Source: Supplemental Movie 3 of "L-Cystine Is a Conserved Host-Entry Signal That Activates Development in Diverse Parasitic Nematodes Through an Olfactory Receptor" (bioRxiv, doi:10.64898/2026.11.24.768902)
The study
The authors look for host chemicals that make the dormant infective larvae of parasitic nematodes (Strongyloides stercoralis and the insect parasite Steinernema carpocapsae) resume feeding and development, and for the receptors involved. A candidate is Ss-OR1, a G protein-coupled receptor from S. stercoralis.

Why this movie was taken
It belongs to a set testing cultured Sf9 insect cells (Spodoptera frugiperda), infected for 24 h with baculovirus, for calcium changes when a compound is added. The cells carry HA-tagged Ss-OR1 or, as a control, human cytochrome P450 oxidoreductase; the compound is L-cystine or D-cystine (200 µM unless stated otherwise). The caption does not say which combination this movie shows. Green is Fluo-4, a calcium dye (brighter when cytosolic calcium rises). Single panel, confocal, one image per second for about 3 min; treatment is added 10-12 s after the start. Played at 6 frames/s. No clock or scale bar is visible in the frames supplied.

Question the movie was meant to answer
Does the calcium signal in the cells change after the compound is added, and if so, when and in which cells?

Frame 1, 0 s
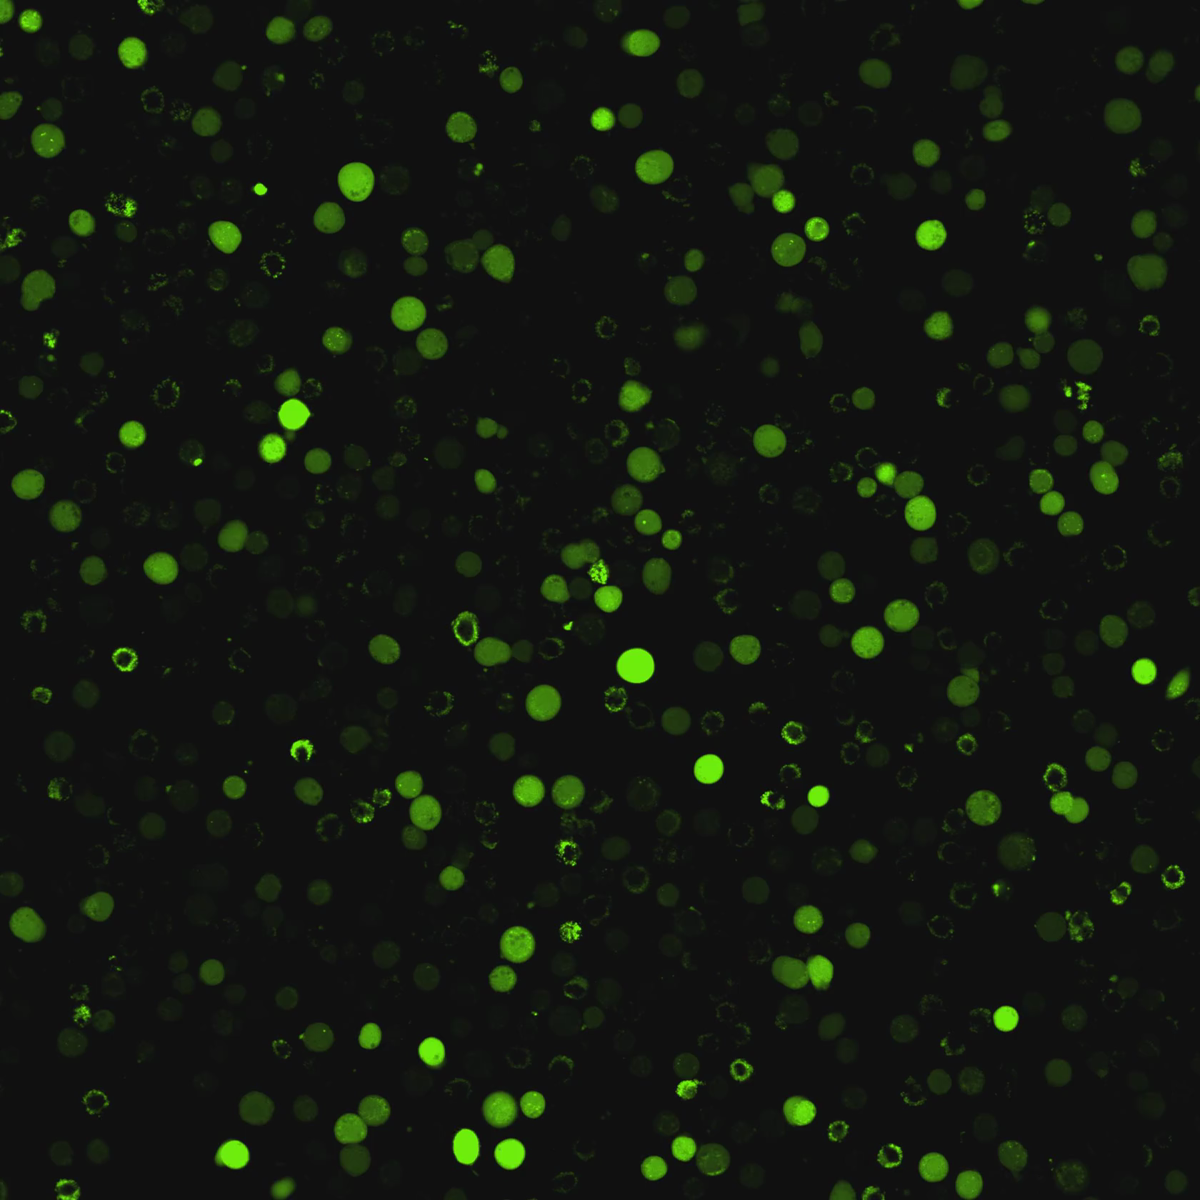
These Sf9 cells are insect cells used as a test bed for a foreign receptor: 24 h after baculovirus infection, they should be making either Ss-OR1 or the control enzyme, a reductase with no known role in sensing cystine. Resting cells generally keep cytosolic calcium near 100 nM by pumping it out or into the endoplasmic reticulum. If Ss-OR1 binds cystine and couples to a Gq-type protein, phospholipase C would make IP3, which opens ER calcium channels, and Fluo-4 would brighten within seconds. That route is a hypothesis here, and the frame cannot tell which protein or cystine form is in use.

Before any compound, the population is already very uneven. Many round cells carry diffuse Fluo-4 at dim to moderate levels, while a few are uniformly very bright, from high calcium, heavy dye loading or failing membranes; the brightest look saturated, so could hide a further rise. Other cells hold dye in granular rings around a dark centre, probably trapped in organelles around the nucleus, where it would report cytosolic calcium poorly. Infection stage and cell health probably add to this spread. Because Fluo-4 brightness also depends on loading, each cell's own baseline is the reference, and the dim, diffusely stained cells have most room to show a response.

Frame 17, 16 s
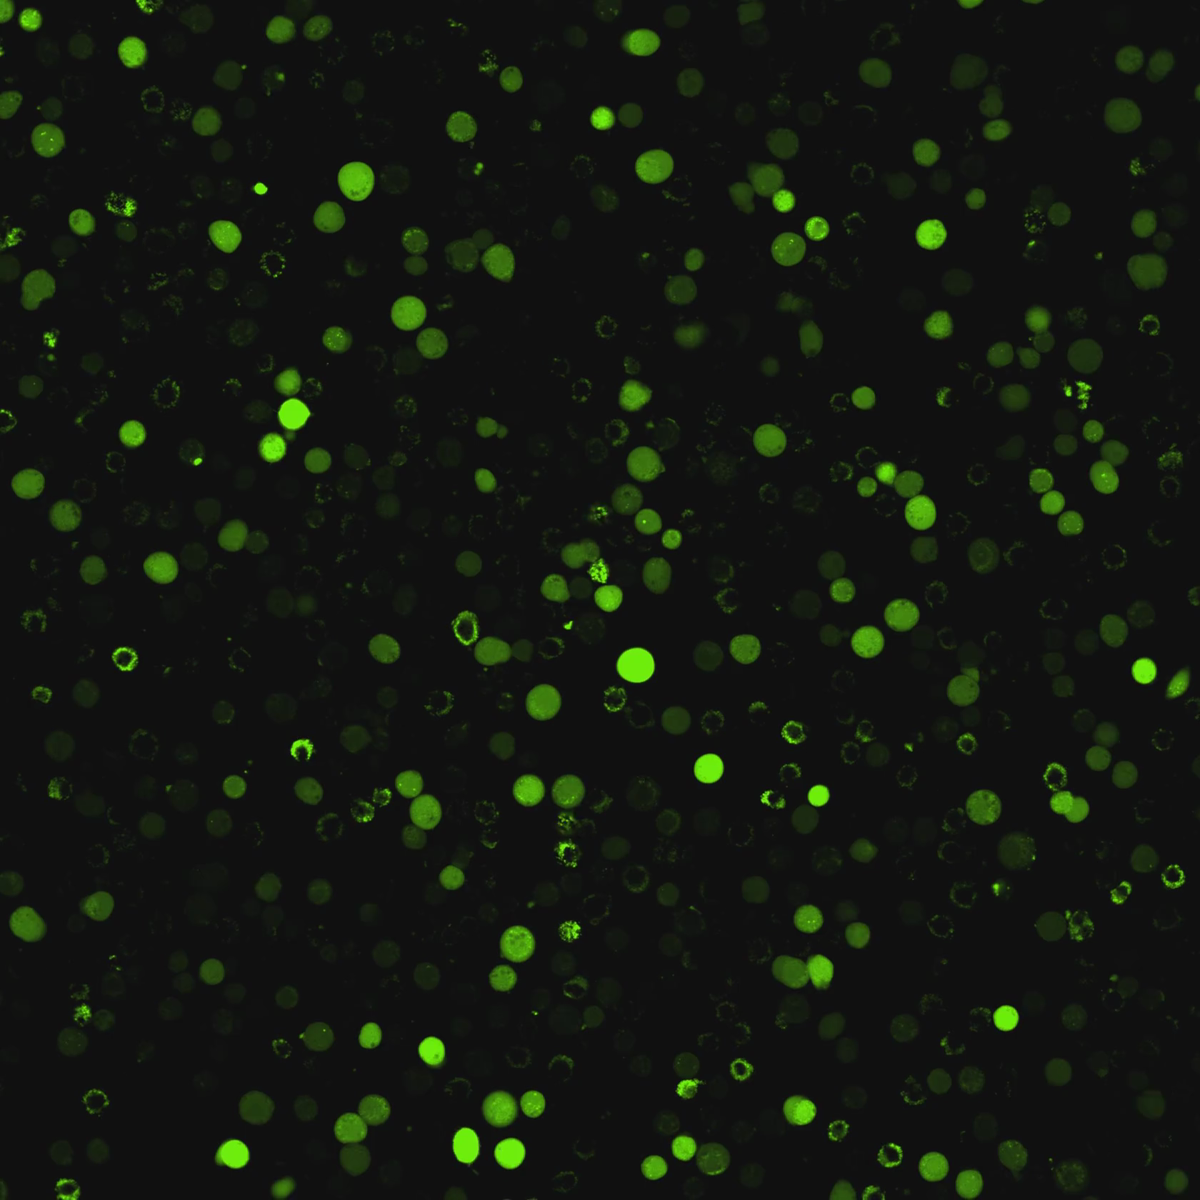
Most Sf9 cells hold their resting calcium steady through the baseline and for the first 4-6 s after the stated addition time, but a few are already changing on their own. Before 11 s, one diffusely stained cell right of centre doubles its Fluo-4, another in the upper right begins a steep climb at about 9 s, and two more bright or moderate cells rise in place. These rises begin before the stated addition, so they are spontaneous: some cells in this infected culture let calcium in or release it without the compound. An upper-left cell does the opposite, losing about half its diffuse signal and keeping granular dye, as if cytosolic dye were escaping or calcium falling.

Two spots near the middle of the field also gain granular dye, which suggests organelle-loaded cells shifting into the focal plane.

At 15-16 s all the cells shift together by about 2% of a cell diameter, the first sign of liquid reaching them. No wave or scattered flashes follow yet, so the disturbance sets off no obvious mechanical response. If the compound has only just arrived, this silence says nothing against receptor signalling, and control or non-responding cells would look the same.

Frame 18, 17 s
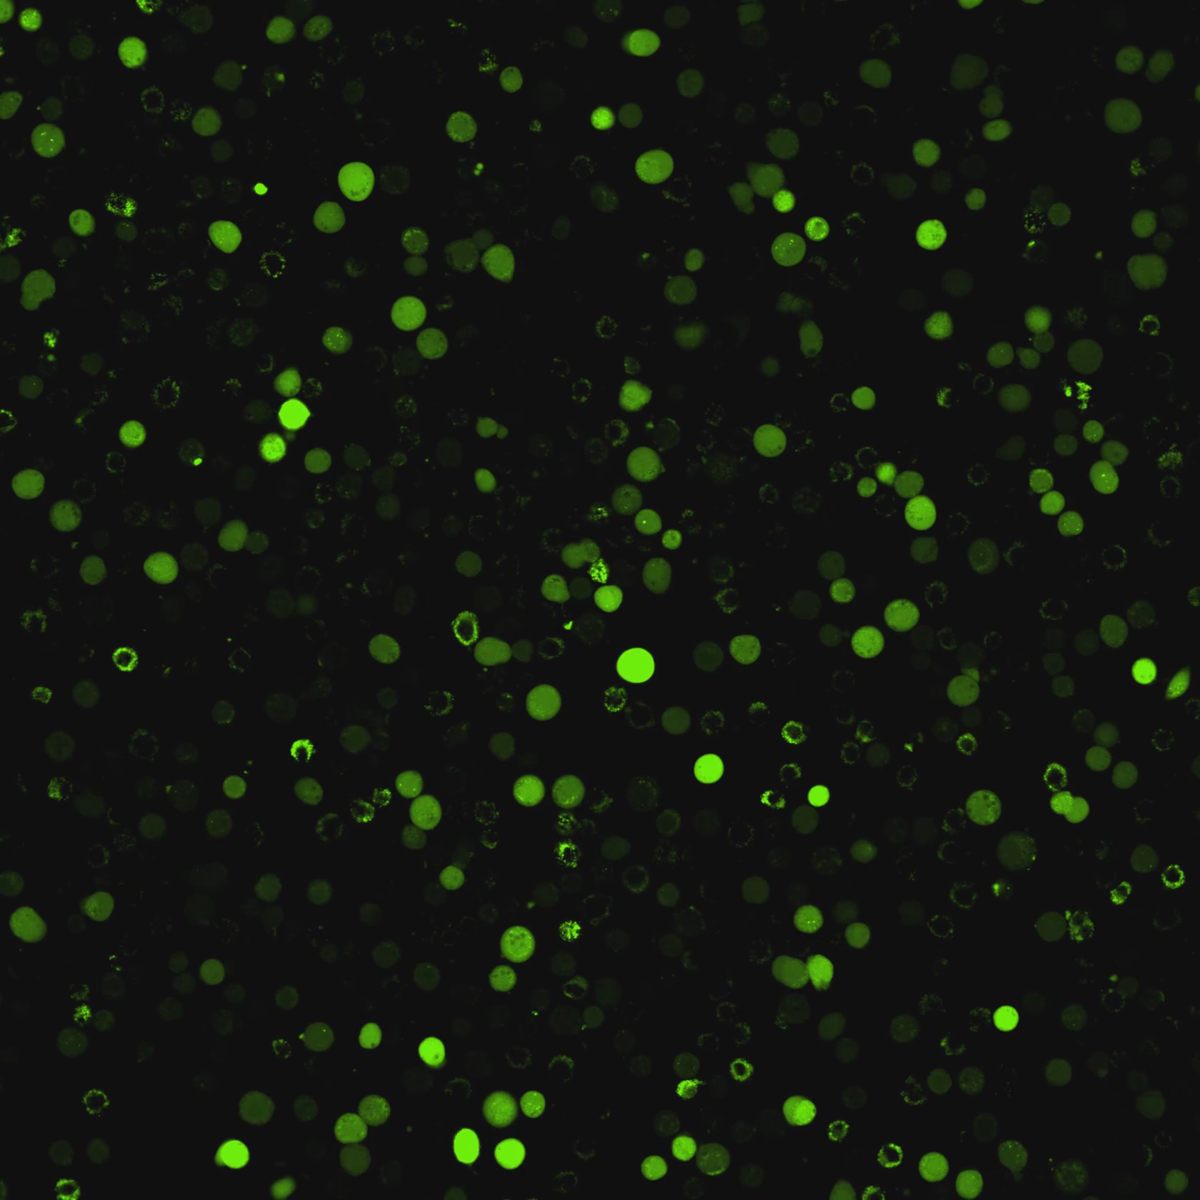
The Sf9 cells show their first shared change 5-7 s after the stated addition time, and it is a small loss of Fluo-4 signal, not a calcium rise. Across the field the typical diffusely stained cell dims by about 4% in this second, more on one side of the field than the other, while the small shared shift of the preceding second begins to relax. Cells with different loading and baseline dim together, which fits arriving liquid changing the focus or light path better than all cells pumping calcium out at once; dilution of dye around the cells may contribute. The granular, ring-stained cells keep their pattern.

This makes the present moment the likeliest time for the compound to reach the cells, later than the stated 10-12 s. No group of neighbouring cells brightens, but a Gq response would need further seconds for IP3 to build and open the ER channels. Receptor cells before their response, receptor cells that ignore this form of cystine, and control cells would all still look alike.

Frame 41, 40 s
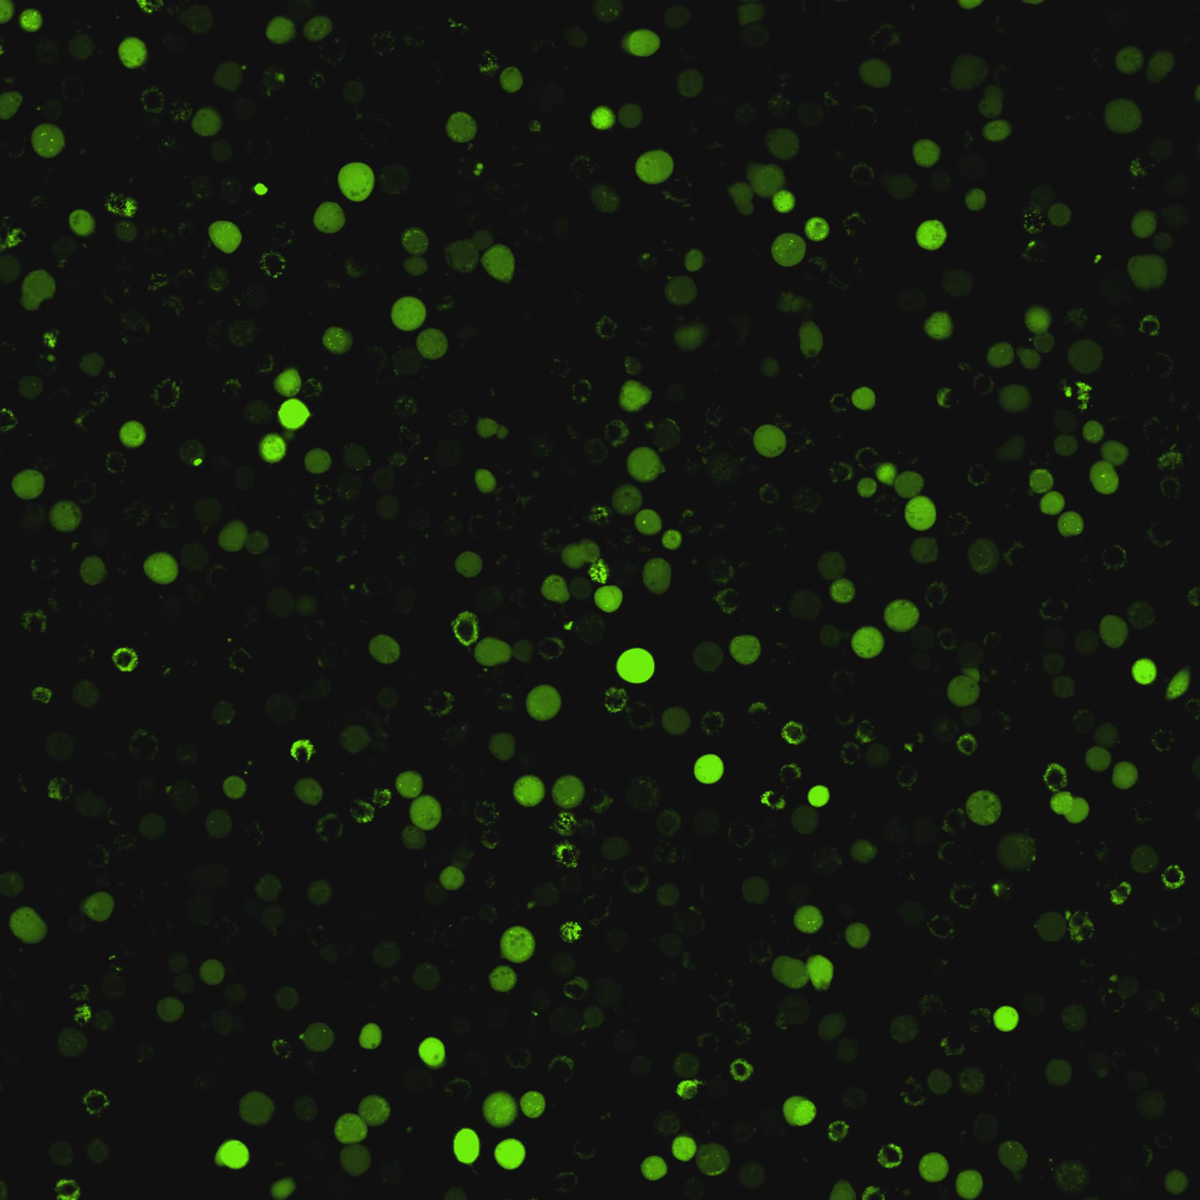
Most of the Sf9 population still holds its resting calcium 28-30 s after the stated addition time, about 6% below its starting Fluo-4 since the shared dimming near 17-18 s. About eight scattered cells step up instead. The clearest, almost dark at 17 s, starts at about 19 s and rises fivefold within 5 s; a moderate cell left of centre rises between 26 and 32 s, and one at the right begins a steep climb at about 36 s. Each was already faintly or moderately visible with the same outline, so a cytosolic calcium rise is likelier than settling into focus.

The first of these follows the disturbance by a few seconds, as a responder would, but the cells do not share an onset and no front crosses the field. Rises were at least as frequent in the ten seconds before the stated addition, so spontaneous or stress-related events can account for them.

In other work, Sf9 cells expressing a ryanodine receptor reached peak calcium less than a minute after caffeine (PMC5289073), so these cells can raise calcium quickly when a release channel opens. The absence of a shared rise begins to count against a strong response, but cannot separate control cells from an insensitive receptor or slow mixing.

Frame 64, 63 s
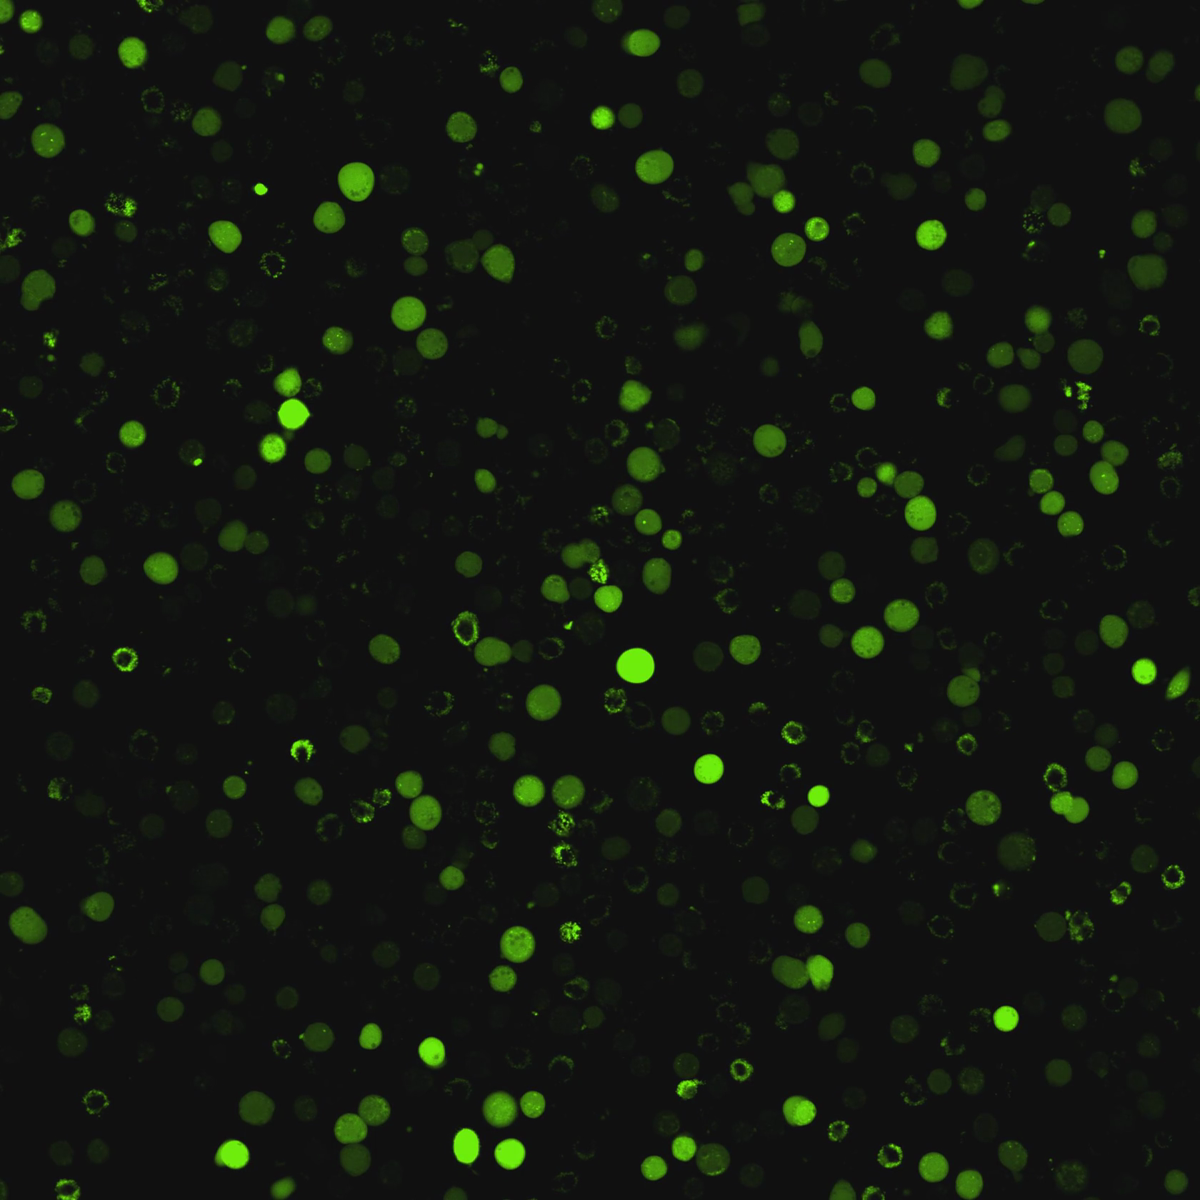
Most Sf9 cells keep calcium near resting level to 51-53 s after the stated addition time, but roughly a dozen individual cells rise during this interval. An adjacent pair below and left of centre is the clearest: one cell roughly doubles within about 4 s at 43-46 s, and its neighbour starts about 2 s later and climbs almost fourfold by 63 s. Both were visible beforehand and brighten in place, so this is a calcium rise, not cells settling into focus. Their sequence could mean that one cell affects the next, or be coincidence. The right-hand cell that was climbing at 40 s peaks at about 48 s and then eases down, which shows pumps still at work in it.

Elsewhere the onsets are scattered, with no front and no common peak. They are about as frequent as before the compound was added, so the few risers at 40 s are not the leading edge of an accelerating response. Slow mixing is becoming a weaker explanation for the lack of a shared rise. Control cells, a receptor that ignores this cystine form, or a receptor too scarce or poorly coupled to Gq would all fit, and rises in saturated cells could be missed.

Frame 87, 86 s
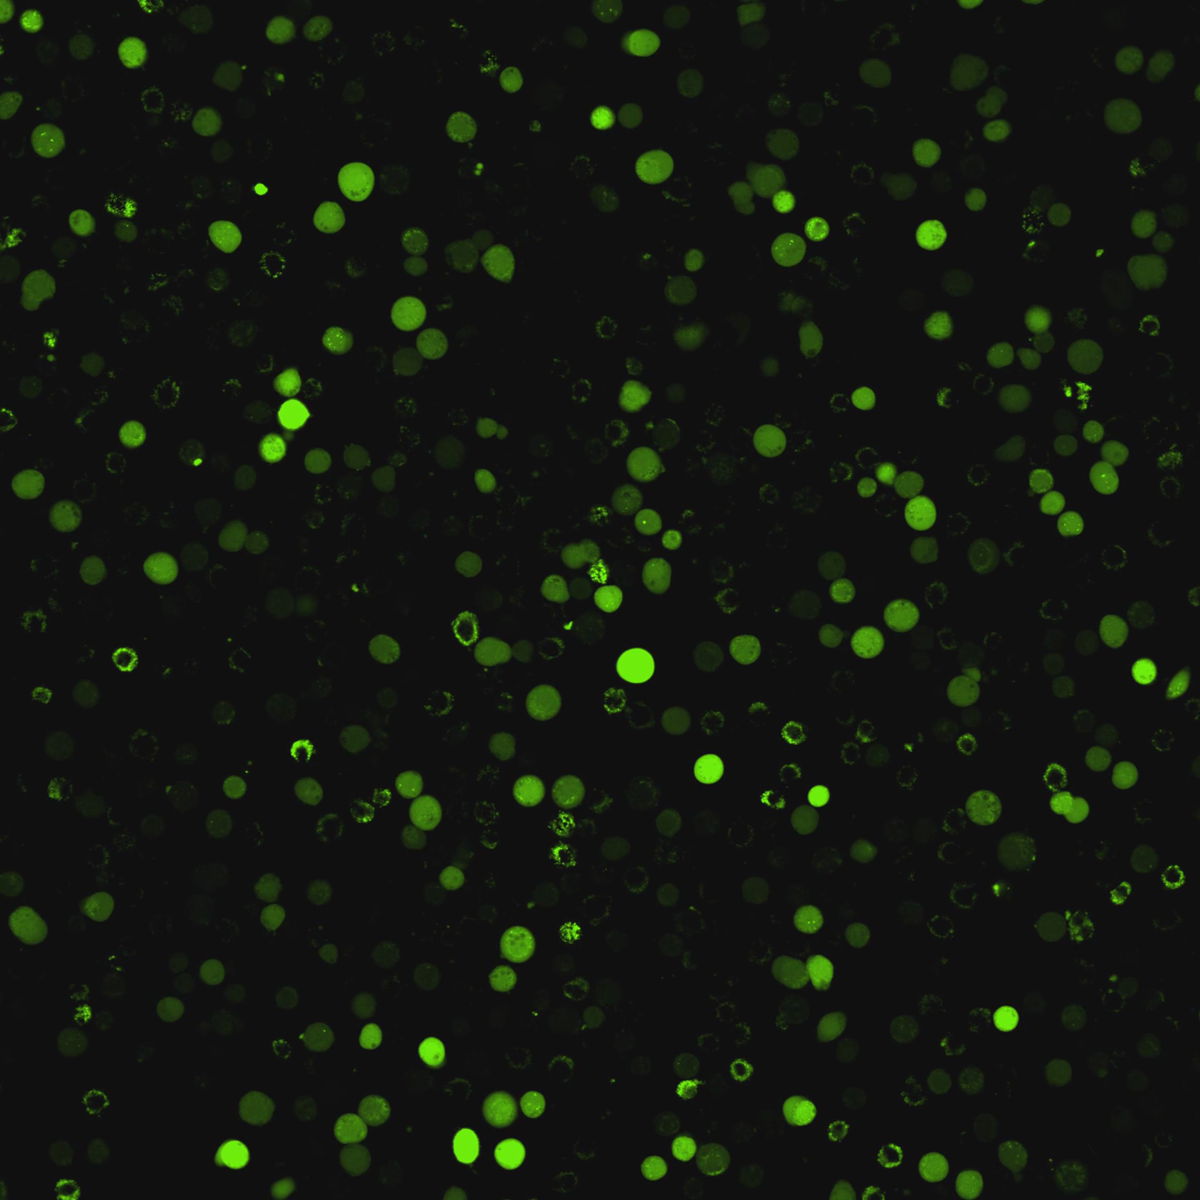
Most Sf9 cells still hold their resting calcium 74-76 s after the stated addition time, while about a dozen scattered cells rise in this interval. Several that were nearly dark at 63 s now carry dim to moderate, diffuse Fluo-4. The clearest case, near the lower edge, was already faintly visible: it starts abruptly at about 64 s, doubles within 7 s and triples by 86 s without falling back. A cytosolic calcium rise is likelier there than a cell drifting into view, and stable neighbours argue against a whole-field focus shift.

Each onset is quick, taking seconds, but the onsets are spread across the whole interval. A receptor meeting its compound at about the same time in every cell would be expected to group them. New rises are also no more frequent than in the seconds before addition, so the compound does not visibly speed them up. Weak, delayed receptor signalling in a few cells could still contribute, as could infection-related calcium leak through failing membranes. Without a control trace these remain unresolved, and a strong population-wide response looks increasingly unlikely.

